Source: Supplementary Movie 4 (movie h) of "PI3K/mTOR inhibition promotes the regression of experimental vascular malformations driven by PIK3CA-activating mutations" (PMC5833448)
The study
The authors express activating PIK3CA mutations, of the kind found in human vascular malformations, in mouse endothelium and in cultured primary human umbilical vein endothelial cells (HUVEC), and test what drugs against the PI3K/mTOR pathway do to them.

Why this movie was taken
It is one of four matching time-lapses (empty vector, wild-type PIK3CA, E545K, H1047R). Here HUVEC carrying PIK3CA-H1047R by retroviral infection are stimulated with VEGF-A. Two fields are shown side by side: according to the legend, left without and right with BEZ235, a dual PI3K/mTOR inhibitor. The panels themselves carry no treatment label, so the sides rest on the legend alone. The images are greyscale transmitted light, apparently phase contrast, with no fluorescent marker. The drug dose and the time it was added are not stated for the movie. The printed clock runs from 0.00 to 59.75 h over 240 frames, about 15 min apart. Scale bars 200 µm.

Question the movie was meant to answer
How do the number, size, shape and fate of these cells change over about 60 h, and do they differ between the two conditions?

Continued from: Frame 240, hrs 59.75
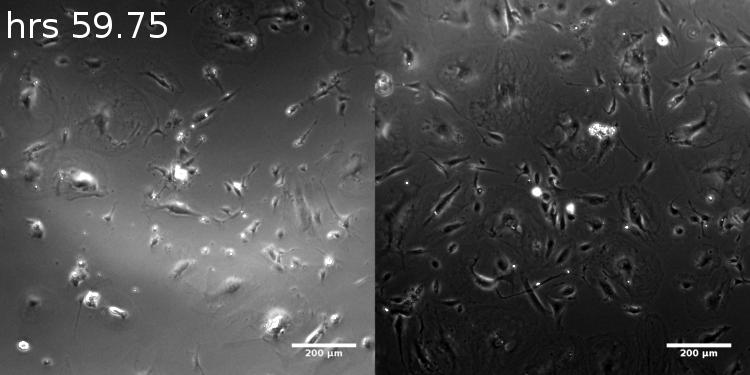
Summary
VEGF-A, through VEGFR2, and H1047R both raise p110α output of PIP3, which drives AKT and mTORC1 and supports survival, growth and motility; BEZ235 should block PI3K and mTOR. Both fields begin as sparse mixtures of small motile spindle cells and very large flat cells, some granular. Brief rounding followed by paired small cells, probably mitosis, is about equally common in both fields during the first 10 h, most convincingly without drug at 0.75-1.50 and 5.75-7.75 h and under BEZ235 at 3.00-3.75 and 4.25-5.00 h. Later the large cells contract, round and sometimes re-spread: an untreated sphere re-spreads after more than 22 h, and a treated sphere about 60 µm wide becomes one granular cell by 29-30 h. Under BEZ235, one giant cell abruptly fills with vesicles at 43.25 h and another cell's 14 h rounding ends at 52.25 h without daughters. Without drug, persistent refractile bodies accumulate from about 42 h, and a flat cell collapses at 49.25-49.50 h. Division-like events continue under BEZ235 to 58 h and occur more rarely without drug. Neither population forms a monolayer, and lysis is never proved.

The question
The movie answers this in outline. Approximate counts of spread, dark cell bodies start alike (about 56 without drug, 60 with), reach nearly 70 in both by 10 h, then diverge to about 50 without and 70 with BEZ235 by 57.5 h, when refractile material covers about 1.2% and 0.65% of the fields. After 10 h, spheres that end as two adjacent dark bodies number about 4 without drug and 12 with it. Giant and stressed cells occur in both fields, so neither is drug-specific.

The companion movies make chance less likely. With E545K, cell bodies fall from about 72 to 39 without drug but rise from 82 to 110 with it. With empty vector they fall in both fields (69 to 44; 59 to 26), and with wild-type PIK3CA they hold without drug (44 to 45) but fall with it (44 to 27). BEZ235 thus goes with fewer control cells but more mutant cells. Giant flat cells are also commoner at time zero in the two mutant movies. Against this stand one field per condition, rough counting, side assignment by legend alone, and no dose, timing of addition or death marker.

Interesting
First, a PI3K/mTOR inhibitor seems to preserve the mutant cells. In fibroblasts, chronic PI3K/AKT/mTORC1 activation, including by PIK3CA mutants, causes p53-dependent senescence [PMC7205866]; excess signalling might similarly exhaust mutant endothelium unless dampened. Density, field choice or incomplete inhibition could also explain it. Confidence is moderate for the pattern and low for the cause. Replicate fields, blinded tracking, EdU, p21, β-galactosidase and phospho-AKT/S6 would test it.

Second, giant cells may be polyploid. One treated cell keeps two paired round bodies, and the 60 µm sphere yields no clear daughters, suggesting failed cytokinesis or reversible contraction. An untreated giant keeps a disc about 300 µm across past 40 h. Confidence is low to moderate. Histone-H2B and membrane reporters, with DNA-content measurement, would decide.

Third, the cell that formed the 60 µm sphere is the one that later gathers its inclusions into a crescent at 40 h, stretches to about 250 µm, then straightens them into a row of beads by 52.75 h. It thus survives rounding by more than a day. Vacuoles, macropinosomes or autolysosomes could be the contents. Dextran uptake, LysoTracker and LC3 imaging would identify them; myosin inhibition would test whether contraction moves them.

